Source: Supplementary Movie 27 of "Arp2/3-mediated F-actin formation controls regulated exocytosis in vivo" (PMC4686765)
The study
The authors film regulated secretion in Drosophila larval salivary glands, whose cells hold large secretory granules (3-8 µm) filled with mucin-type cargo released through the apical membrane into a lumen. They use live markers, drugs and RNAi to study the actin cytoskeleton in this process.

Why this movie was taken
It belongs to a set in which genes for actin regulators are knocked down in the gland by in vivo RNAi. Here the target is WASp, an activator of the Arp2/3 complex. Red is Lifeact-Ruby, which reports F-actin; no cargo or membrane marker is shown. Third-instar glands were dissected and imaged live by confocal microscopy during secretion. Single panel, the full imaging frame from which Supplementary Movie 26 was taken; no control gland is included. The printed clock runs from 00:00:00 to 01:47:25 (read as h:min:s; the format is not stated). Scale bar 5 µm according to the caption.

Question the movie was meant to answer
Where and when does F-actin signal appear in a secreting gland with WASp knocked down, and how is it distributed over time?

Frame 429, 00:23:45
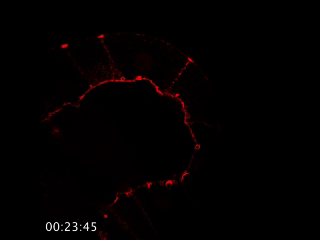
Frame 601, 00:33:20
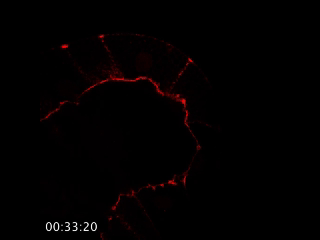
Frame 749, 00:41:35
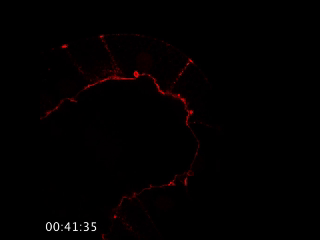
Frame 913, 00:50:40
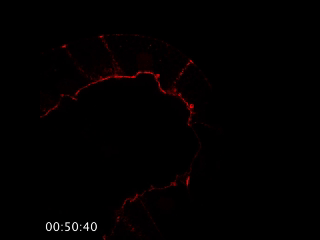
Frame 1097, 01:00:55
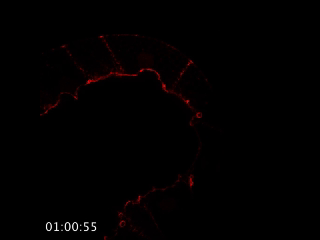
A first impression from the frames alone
A one-sided F-actin arc becomes a basally directed streak that persists for over an hour instead of clearing. Seen: an arc wider than a usual granule ring forms from about 21:35, straightens into a streak by about 26:00, stays bright while ordinary coats nearby come and go within minutes, becomes thick and lobed near 01:00:55, shrinks by about 01:14, and ends as a compact spot. Nearby cortex gains signal late, against the general dimming. Inference: WASp loss may leave a fused granule with an asymmetric coat that collapses into a crumpled membrane fold and cannot be retrieved, so actin turnover as well as assembly would be affected. The lobes at 01:00-01:05 could be later granules fusing to this remnant. Alternative: stable junctional actomyosin at a tricellular corner.

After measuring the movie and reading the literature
Lopsided actin coat leaves an hour-long streak
In one fly salivary gland with WASp knocked down, one lopsided actin arc at a corner between two cells shrinks into a streak along the cell border that outlasts the usual three-minute coats by more than an hour, though whether it is still the same material cannot be tested.

What is missing comes first. No membrane, cargo or junction marker, photobleaching, z-stack, second WASp-RNAi actin gland or hour-long control exists among these files, so cause and material cannot be tested. The count is one streak in one gland.

Salivary gland cells empty giant granules into a central lumen; a fused granule normally gains an actin coat and is squeezed empty. This film shows F-actin alone, with WASp reduced by RNAi.

The first reader's description holds. At 21.1-21.6 min an open, hooked arc appears beside the corner where two cells meet. Its bright part lies up to 12 pixels off the line of the lateral border, and by 33 min has become a short streak about 1 pixel from it. The match is not exact: for much of the time the two differ in angle by 14-27 degrees. Signal stays detectable in every kept frame to 107 min and grows from 1.1 to about 2.2 times other bright cortex as the film dims. Eighty other apical events last a median 2.9 min, though that detector cannot see long-lived features. Saturation, repeats and jumps do not explain it. The lobed phase at 58-65 min is a real rise, but no ring is seen joining it. The late gain in nearby cortex is general, and by the end the spot is no brighter against its surroundings than another junction.

The origin is probably a fused granule with an uneven coat. The authors' own Movie 26 is another granule in this gland, about 35 pixels away (match 0.90). Its arc condenses too, but falls to cortex level by 38.9 min. A third arc between them cannot be timed. An Arp3-knockdown arc lasts to the end of its film. Uneven arcs thus belong to the published phenotype; hour-long survival is 1 of about 3 here.

The corner had brightened at 11-12.5 min, and a control shows steady border actin. I favour a condensed coat that comes to rest at the junction (50%), with purely junctional actin close behind (38%). A general turnover defect is unsupported, since most coats clear in minutes.

The paper reports 'limited and unevenly distributed' F-actin and shows the neighbour for 150 s, not this streak. Later work found stalled, actin-coated vesicles under Arp2/3 inhibition. This is a small new detail of a known phenotype. Junction and membrane markers with Lifeact, scored by distance of each arc from a border, would decide it.

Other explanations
1. JUNCTIONAL ACTIN AT A CELL CORNER, granule coat incidental (about 38%). For: the streak lies about 1-2.5 px from the lateral border line for most of 33-89 min; the corner brightened at 11-12.5 min; control 4D movie has lasting border bands; stationary foci elsewhere late. Against: it begins as a hook off the border; angle mismatch of 14-27 degrees for much of the time; at 45-60 and 60-75 min the corner is 4.7 and 4.1 times its flank, while three other apical junctions are 1.5-1.9 and 1.9-2.4 times. That comparison is weak: ROIs are fixed, one of four junctions drifted out, and the fixed-pixel 10th-percentile measure in the same call went the other way at 30-60 min (corner 76 then 23; J1-J3 87-109 then 45-63), because the streak moves.
2. STALLED COATED GRANULE OR UNRETRIEVED MEMBRANE FOLD lasting an hour (about 8%). For: an Arp3-RNAi arc persists to the end of its film; stalled coated vesicles under Arp2/3 inhibition are published. Against: the feature becomes a line with no visible lumen. No membrane marker.
3. FOCUS OR TISSUE MOVEMENT (about 4%). For: the lumen and section change late. Against: nucleus signal beside it stays 2.4-3.8 to about 78 min and borders stay in view.
4. LATER GRANULES FEEDING THE STREAK at 58-65 min, an addition to any of these: no ring joins it in frames sampled at 1041-1237; a ring beside it at 753-777 clears by 789. Not excluded, not supported.

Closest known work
NEAREST: PMC4686765 (source; passages, Fig. 5 and Supplementary Fig. 6 opened): the same gland and same type of uneven arc, on a neighbouring granule. What is left as new: one deposit that stays detectable for over 80 min at a cell corner.
PMC10501449 (passages opened): acute high-dose Arp2/3 inhibition makes stalled, actin-coated vesicles accumulate at the apical membrane; myosin II loss also stalls vesicles; wild-type vesicles empty by membrane crumpling. Same: coated vesicles that do not finish when branched actin is lost. Differs: stalled vesicles, not an arc becoming a border streak, and no WASp RNAi in the passages read.
PMC10038153 (passages opened): Swip-1 and recruitment order; no long-lived streak in the passages read.
PMC4359923 (passages opened): coat contraction in lung cells; background only.
PMC7348895 (not opened, abstract only): review.
Kamalesh 2021, Rousso 2016 and Segal 2018, cited in PMC10501449, did not come up in searches and were not read; one of them may describe long-lived coats.

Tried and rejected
Is the streak the authors' featured event? No: template matching over flips and 12 rotations picks the neighbour at x 149, y 187; the first exhaustive match printed nothing. Normalised persistence labelling merged cortex and fixed borders into 60-106 min events, so transients were detected against a per-position baseline, which misses long-lived features by design. Fixed junction ROIs drift and gave mixed results: maximum over flank favours a special corner to 75 min, the 10th-percentile measure does not at 30-60 min, and by 90-108 min the corner equals J1. The line fit locked onto small fragments at 389-396 and 450-470, so early offsets are approximate. Control s5 is a saturated projection with a burned-in clock, so only its border band was used. 'Cannot be retrieved' and impaired turnover were dropped for lack of a membrane marker, photobleaching or matched control.

